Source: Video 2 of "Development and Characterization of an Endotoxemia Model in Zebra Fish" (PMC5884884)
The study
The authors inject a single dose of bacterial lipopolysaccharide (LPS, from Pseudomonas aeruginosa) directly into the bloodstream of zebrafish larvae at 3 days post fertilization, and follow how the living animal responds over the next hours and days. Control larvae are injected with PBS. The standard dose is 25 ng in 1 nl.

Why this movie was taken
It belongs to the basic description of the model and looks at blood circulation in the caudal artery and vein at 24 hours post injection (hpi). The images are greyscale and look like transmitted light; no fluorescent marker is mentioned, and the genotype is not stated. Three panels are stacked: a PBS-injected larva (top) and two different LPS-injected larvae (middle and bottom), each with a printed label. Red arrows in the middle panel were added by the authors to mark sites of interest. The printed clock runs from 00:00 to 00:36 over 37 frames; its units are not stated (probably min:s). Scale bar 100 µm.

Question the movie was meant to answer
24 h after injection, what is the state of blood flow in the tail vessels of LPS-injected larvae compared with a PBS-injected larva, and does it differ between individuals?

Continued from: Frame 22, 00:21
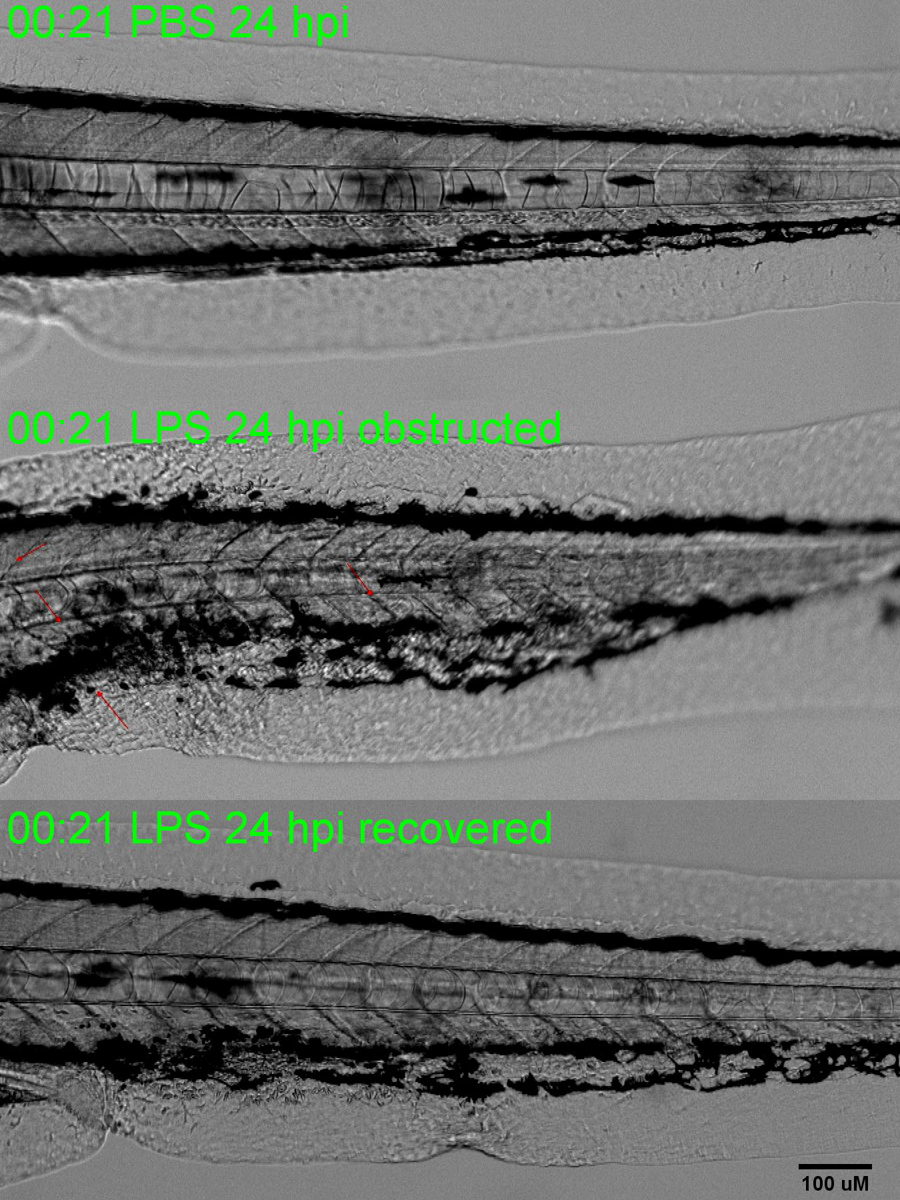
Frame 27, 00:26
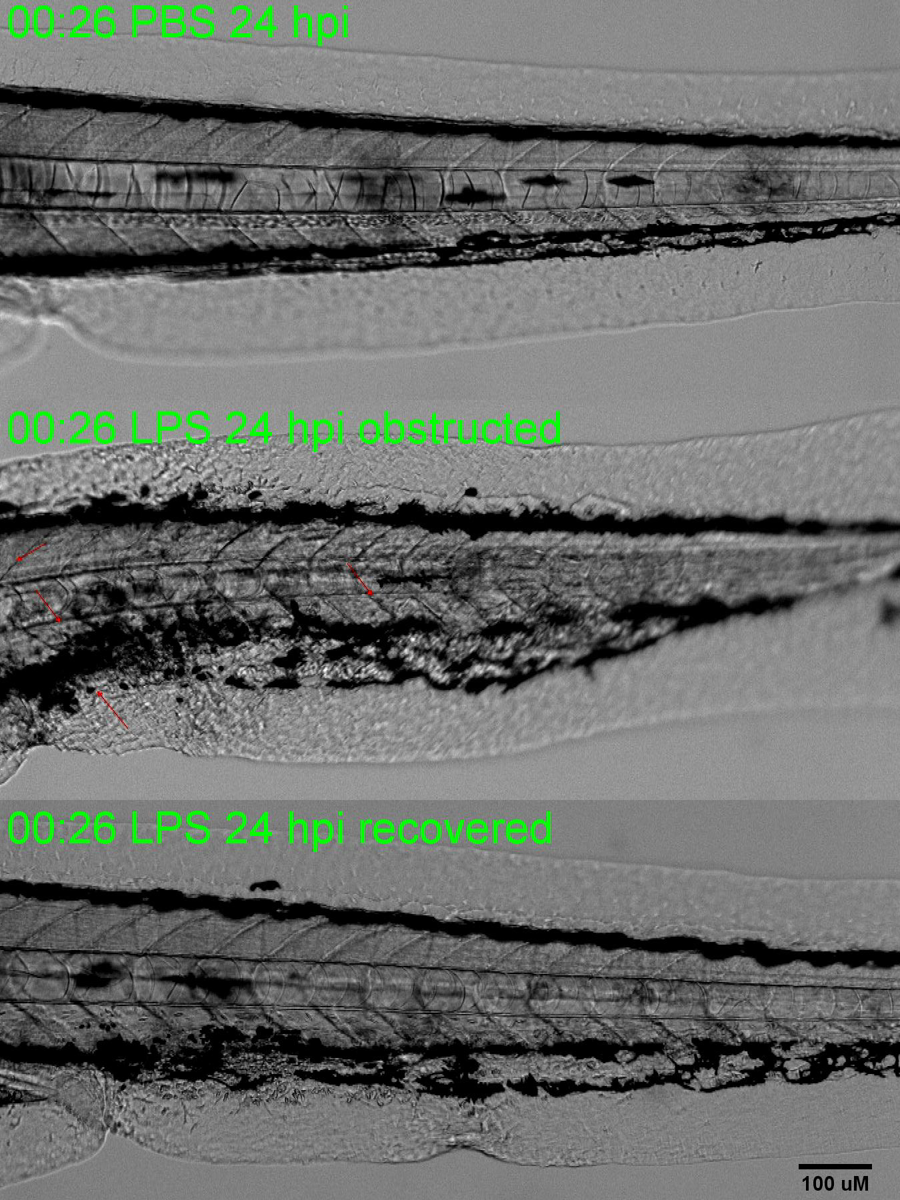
The obstructed larva's arterial column advances toward the tail. After the turn at 00:21 it makes several forward steps and ends about 10 µm further along, with only one small slip back. That is the normal arterial direction, but the gain is about one red-cell length in five frames, whereas the other two larvae replace every arterial cell in one. Such creep could mean that a downstream resistance has eased slightly, that fluid is leaking out of the vessel, or that upstream pressure has risen; none of these is visible.

The channel by the ventral arrow has now fallen quiet, with its cells lodged in the same pattern throughout. Movement has thus stopped near the vent while the artery above it creeps forward, so the vessels of this tail do not share a single fate. The mid-tail venous tissue and roughened fin fold remain unchanged.

The PBS and recovered larvae continue to renew the cells in artery and vein. In the PBS larva intersegmental traffic is brisk, while in the recovered larva no intersegmental vessel shows clear passage over these few frames, which fits sparse or intermittent branch flow.

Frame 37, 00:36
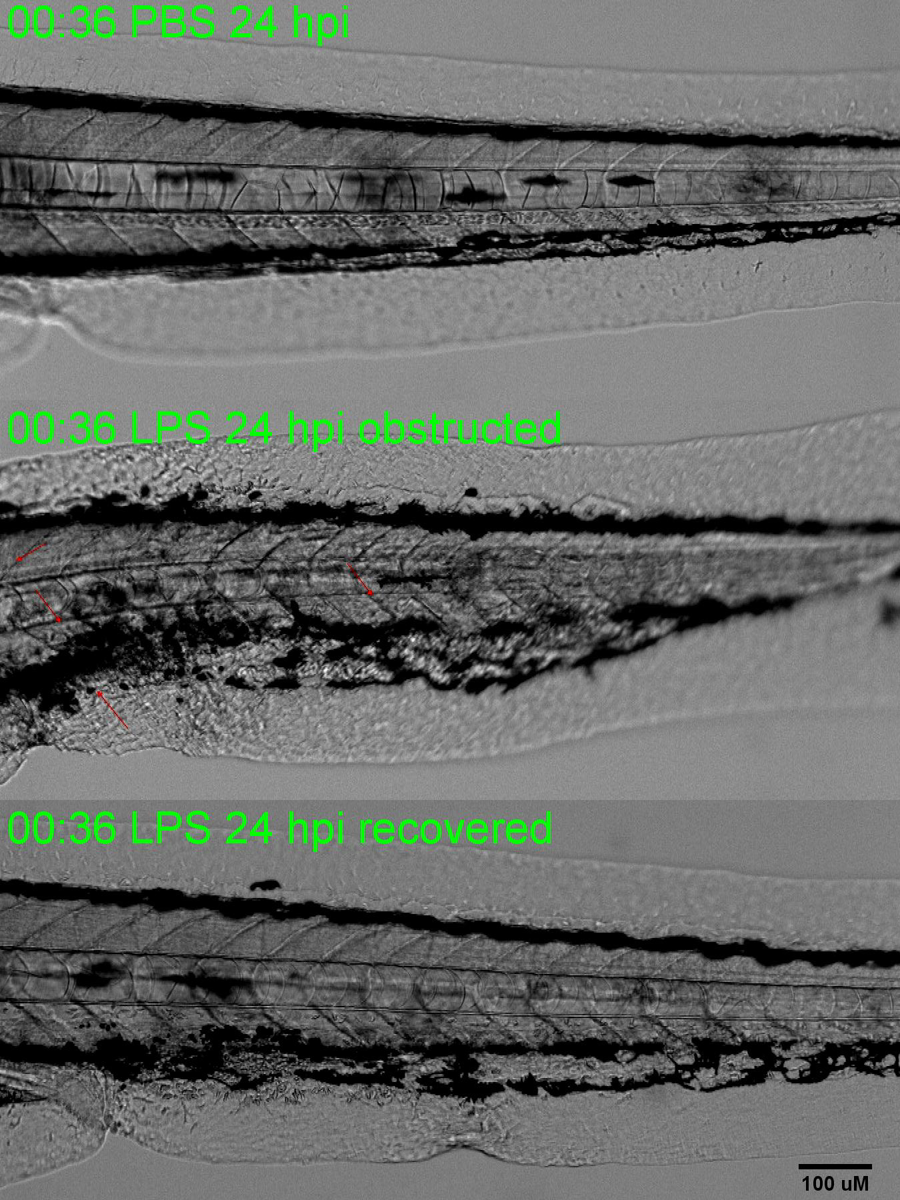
The obstructed larva ends as it began, with arterial blood shifted back and forth rather than carried onward. Its column keeps stepping tailward, by about 12 µm up to 00:33–00:34, and then recoils about 10 µm toward the head in the last two frames. The same cells remain in view, so almost nothing has been delivered along this artery. The channel by the ventral arrow stays quiet until the final frames, when it stirs slightly as the column recoils. Single cells cross the intersegmental vessel by the dorsal arrow more often, but the segments behind it stay silent. This is obstruction with residual pressure, not complete standstill; a clot, compression by swelling or packed cells could each be the cause.

The PBS larva keeps replacing the red cells in artery, vein and more than a dozen intersegmental vessels. The recovered larva renews artery and vein, with passage in about five segments. Its recovery itself was not seen, since no earlier impairment was filmed. The same treatment can leave larvae with very different perfusion at 24 h, perhaps because inflammation, clotting or delivered dose varies, but two LPS larvae cannot show how often.

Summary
In the larval tail, the heart drives red cells tailward through the caudal artery beneath the notochord, and the caudal vein returns them through blood-forming tissue. In the PBS larva, artery and vein replaced their cells at every step from 00:00 to 00:36, and more than a dozen intersegmental vessels carried passing cells. In the recovered LPS larva, artery and vein also renewed at every step, with fewer and more intermittent intersegmental vessels. In the obstructed LPS larva, the same arterial cells stayed in view and moved as one column: a net 18 µm or so headward by 00:17, a stall near 00:18–00:20, tailward creep of nearly 30 µm until 00:33–00:34, then a 10 µm recoil, with rocking of about 6 µm superimposed. A channel near the vent fell quiet at about 00:20 and stirred at the end. Only one intersegmental vessel, at the vent end, carried cells. LPS can injure endothelium and promote clotting, as known from other endotoxemia work, but the cause of the block was not seen. The kymograph line misses most of this because it scarcely crosses the moving vessels.

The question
The movie answers it for these three animals. Blood flow is brisk in the PBS larva and open in the recovered larva, including venous return. In the obstructed larva, arterial blood is trapped and oscillating, with no visible passage in the branches behind the vent end and a still mid-tail venous region, though pigment could hide some flow. The individuals therefore differ clearly. Flow speed and direction cannot be read in the PBS and recovered larvae because cells are replaced between frames; in the obstructed larva displacement can be measured, but sampling may miss individual heartbeats. One PBS and two LPS larvae cannot show frequency, and recovery was not filmed. A different LPS larva filmed at 8 hpi (Movie S1) shows most of the tail vessels nearly still, so a similar state occurs earlier, but it is not the same animal.

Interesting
First, the trapped column moves in step over about 0.5 mm, and its swings shrink from about 5 µm per frame near the vent to about 1 µm near the tail tip. A heart pushing against a closed far end, with some give in the vessel or packed cells, would do this. The gradient is measured and the cause is a guess; faster filming with thrombocyte and vessel reporters would show whether a clot sits downstream.

Second, the channel by the ventral arrow stopped while arterial cells above it began to creep tailward. Perhaps a plug lodged there or blood was redirected. Confidence in the stop is good, but the vessel's identity is only probable; an endothelial reporter would settle it.

Third, damage in the obstructed larva is uneven: fin folds and ventral tissue are roughest near the vent, where some blood still moves, and smoother toward the tail tip, where perfusion is poorest. Local inflammation, oedema or injection injury therefore explains it better than lack of flow alone. Dark rounded fragments outside the pigment stripes may be melanophore debris or pigment taken up by macrophages; macrophage and melanophore reporters with a cell-death stain would separate these.

